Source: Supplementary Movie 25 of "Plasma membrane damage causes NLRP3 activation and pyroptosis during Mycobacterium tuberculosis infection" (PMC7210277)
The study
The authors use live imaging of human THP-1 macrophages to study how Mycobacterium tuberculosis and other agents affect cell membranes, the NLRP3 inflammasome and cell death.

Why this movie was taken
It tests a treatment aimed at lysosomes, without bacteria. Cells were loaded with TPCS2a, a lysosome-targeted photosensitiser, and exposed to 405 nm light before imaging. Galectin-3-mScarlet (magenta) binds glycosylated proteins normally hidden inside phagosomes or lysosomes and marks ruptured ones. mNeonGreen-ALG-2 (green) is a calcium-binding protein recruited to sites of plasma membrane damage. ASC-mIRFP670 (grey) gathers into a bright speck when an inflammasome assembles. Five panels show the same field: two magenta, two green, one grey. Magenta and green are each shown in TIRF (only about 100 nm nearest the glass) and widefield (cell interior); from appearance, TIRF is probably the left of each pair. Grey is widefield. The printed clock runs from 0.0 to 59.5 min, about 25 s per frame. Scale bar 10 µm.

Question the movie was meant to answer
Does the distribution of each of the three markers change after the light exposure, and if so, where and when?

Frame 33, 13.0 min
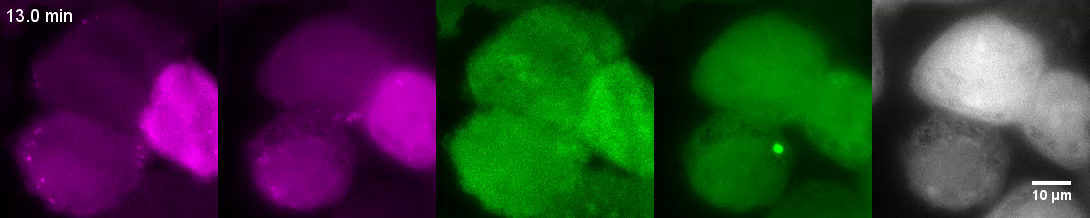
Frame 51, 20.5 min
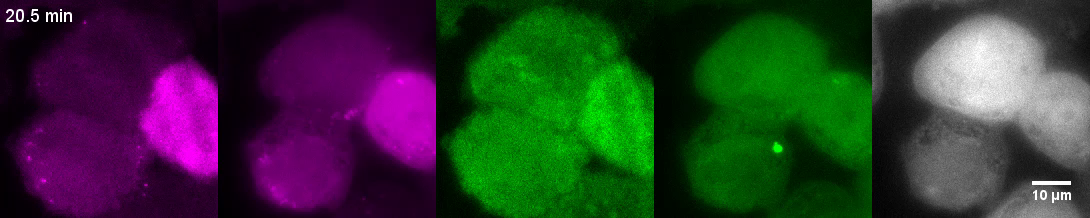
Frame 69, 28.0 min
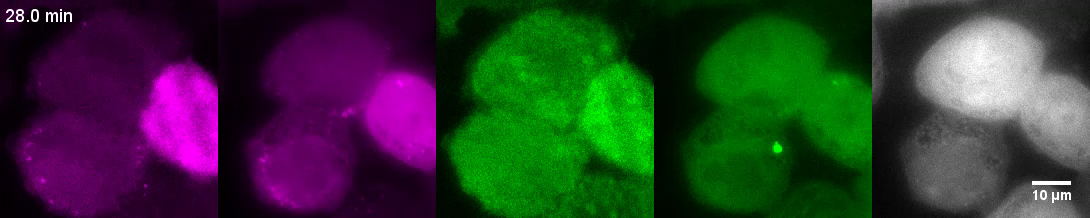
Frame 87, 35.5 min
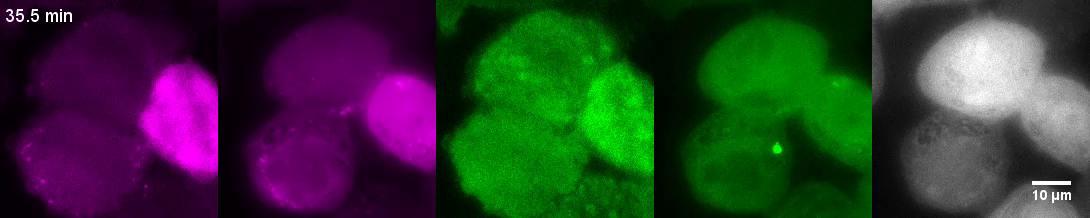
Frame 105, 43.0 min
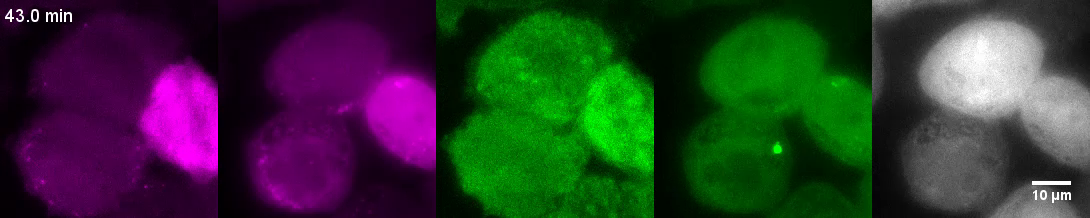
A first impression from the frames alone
ALG-2 arrives after galectin-3 on a ruptured lysosome and keeps growing for about 45 min. Frames: a galectin-3 punctum emerges at about 10.5 min. ALG-2 joins weakly at 12 to 13 min and still rises to its strongest near 58 min, although galectin-3 is level from about 25 min. Established: ALG-2 senses calcium and ESCRT repair normally precedes galectin-3, so this order is reversed and prolonged. Inference: the lysosome may keep leaking calcium, or a second ALG-2 pool (lysophagy, adaptor or contact-site related) may be recruited to an unrepaired lysosome. Continued growth after galectin-3 levels off argues against simple bleed-through.

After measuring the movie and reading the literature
Calcium sensor gathers on a few galectin-marked lysosomes
After light damage to lysosomes, one cell in one field gathers the calcium sensor ALG-2 at two clear galectin-3-marked spots for most of an hour, but ALG-2 arrives second at only one of the two and keeps growing at only one, while the apparent stop in galectin-3 is largely a display limit.

No single-colour, calcium, LAMP1 or light-only control exists for this movie, and no other movie uses TPCS2a, so cause cannot be tested. What follows is one field, one responding cell of three clearly visible, and two main spots.

Light-activated TPCS2a ruptures lysosomes. The authors used it to show that rupture alone leaves the plasma membrane and inflammasome quiet. The first reader saw ALG-2 joining a galectin-3-marked lysosome late and growing for 45 min.

The ALG-2 spot is real. In the bright right-hand cell galectin-3 gathers at 8-11 min and ALG-2 appears in the same place; its peak rises from about 3 to 50 units while same-depth positions stay at or below 2.5. A second site and fainter deeper ones carry both markers. Late in the movie 4 of 15 galectin-3 peaks in that cell, and 0 of 12 in the lower cell, carry ALG-2. Equally bright galectin-3 puncta without ALG-2, and a very bright green aggregate without galectin-3, make bleed-through unlikely.

Three parts of the claim fail or weaken. Order: ALG-2 lags by 2 min at half-rise at the main spot, though both reach a quarter together; at the second spot it leads by 4.5-7.5 min, a reading blurred by cell edge and haze. Growth: the main spot grows to the end, the second peaks at 45-50 min and falls, and ALG-2 at the cell junction comes and goes. Plateau: galectin-3 reaches the display limit from about 24 min, and its summed signal still rises 1.7-fold while ALG-2 rises 2.1-fold.

Other measurements count against a clean reading: a weak matching rise in ASC, contrast sharpening during onset, and some TIRF ALG-2 at the second spot, no stronger than its early level.

My reading is that ALG-2 collects on a few damaged lysosomes and the main spot enlarges partly by clustering. Calcium leak, failed repair and lysosome identity are inferred. ER exit-site ALG-2 nearby is the strongest rival.

The paper mentions only the absence of ALG-2 events at the plasma membrane. Supplementary Fig. 7g prints this field, and its +60 min panel shows the spots without comment. ALG-2 after galectin-3 is reported there for bacteria and silica and visible in three opened movies. Lysosomal ALG-2 recruitment is established (PMC10907313). What remains new is its duration at two spots in one cell; one relevant ALG-2 paper could not be opened. This is not a reversal of the repair sequence.

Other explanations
These overlap, so the figures need not sum to one.
1. Several marked lysosomes clustering into one unresolved spot: about 50% as cause of late growth. For: area rises in both channels, early spot has two lobes, the 53-min step occurs in both. Against: ALG-2 sum rises somewhat more, though Gal-3 is clipped.
2. ALG-2 at ER exit sites or a Golgi-like region beside the lysosomes: about 20%. For: ALG-2 haze precedes the spots, ALG-2 leads at the second spot, ALG-2 goes to ER exit sites on calcium release. Against: main spot overlays Gal-3 within about 1 px while moving.
3. Autofluorescence, photosensitiser light or thicker cytoplasm: about 12% as main cause. For: weak ASC rise. Against: very different relative excess between channels.
4. Plasma membrane damage, including the upper membrane: about 8%. For: second spot has some TIRF ALG-2 at 25-45 min, no stronger than its early baseline; widefield cannot exclude upper membrane. Against: no lasting TIRF signal at the main spot; it lies about 13 px inside the outline.
5. Bleed-through: about 4%. Against: equal Gal-3 puncta without ALG-2, bright green aggregate without Gal-3. Caveat: unknown display transform and no single-colour cells.
6. Focus or retraction as sole cause: about 5%. For: the edge retracts about 13 px in 20 min and contrast sharpens during onset, so onset times may be shifted. Against: controls do not brighten and late focus proxies are steady.

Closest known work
Nearest opened: PMC10907313 (passages): ALG-2 recruited to lysosomes and ER exit sites on drug-triggered calcium release, imaged before and at 15 min. Same: ALG-2 on lysosomes. Differs: stimulus, no Gal-3 order in passages read, short. What is left as new is small: ALG-2 lasting 45-50 min at two Gal-3-positive spots after photodamage.
PMC7210277 (source, opened): ALG-2 after Gal-3 at Mtb and silica, assigned to plasma membrane; spots visible but undescribed here.
PMC12865045 (passages): LLOMe; ALG-2 not required for ESCRT recruitment; Gal-3 and ALG-2/Gal-3 colocalisation measured; no photodamage.
PMC13442042 (passages): suggests ALG2-ALIX may matter more in severe damage; ALG2 mobilised from ER exit sites.
PMC6282207 (passages): ESCRT earlier than autophagy factors; Gal-3 reported to bind ALIX and TSG101.
PMC12217163 (passages): some vesicles carry CHMP2A and galectin-8; no ALG-2 result found.
PMC10481663 (passages): TECPR1 before galectin; no ALG-2 passage returned.
PMC9436306: search listing only, ALG-2/ALIX/CHMP4B in vitro.
PMC11145288: not available; may already hold ALG-2 kinetics.

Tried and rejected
Reversed order as a rule: 1 of 2 spots, rejected. Growth to the end as a rule: 1 of 2, rejected; junction ALG-2 is transient. Gal-3 plateau as evidence: clipped, rejected. Bleed-through: unlikely. Late focus or illumination drift: unlikely, but contrast changed during onset. Repeated frames: 24 removed. ALG-2 sigmoid fits were unusable, so thresholds and bootstrap half-rise were used. First script failed on a missing module.

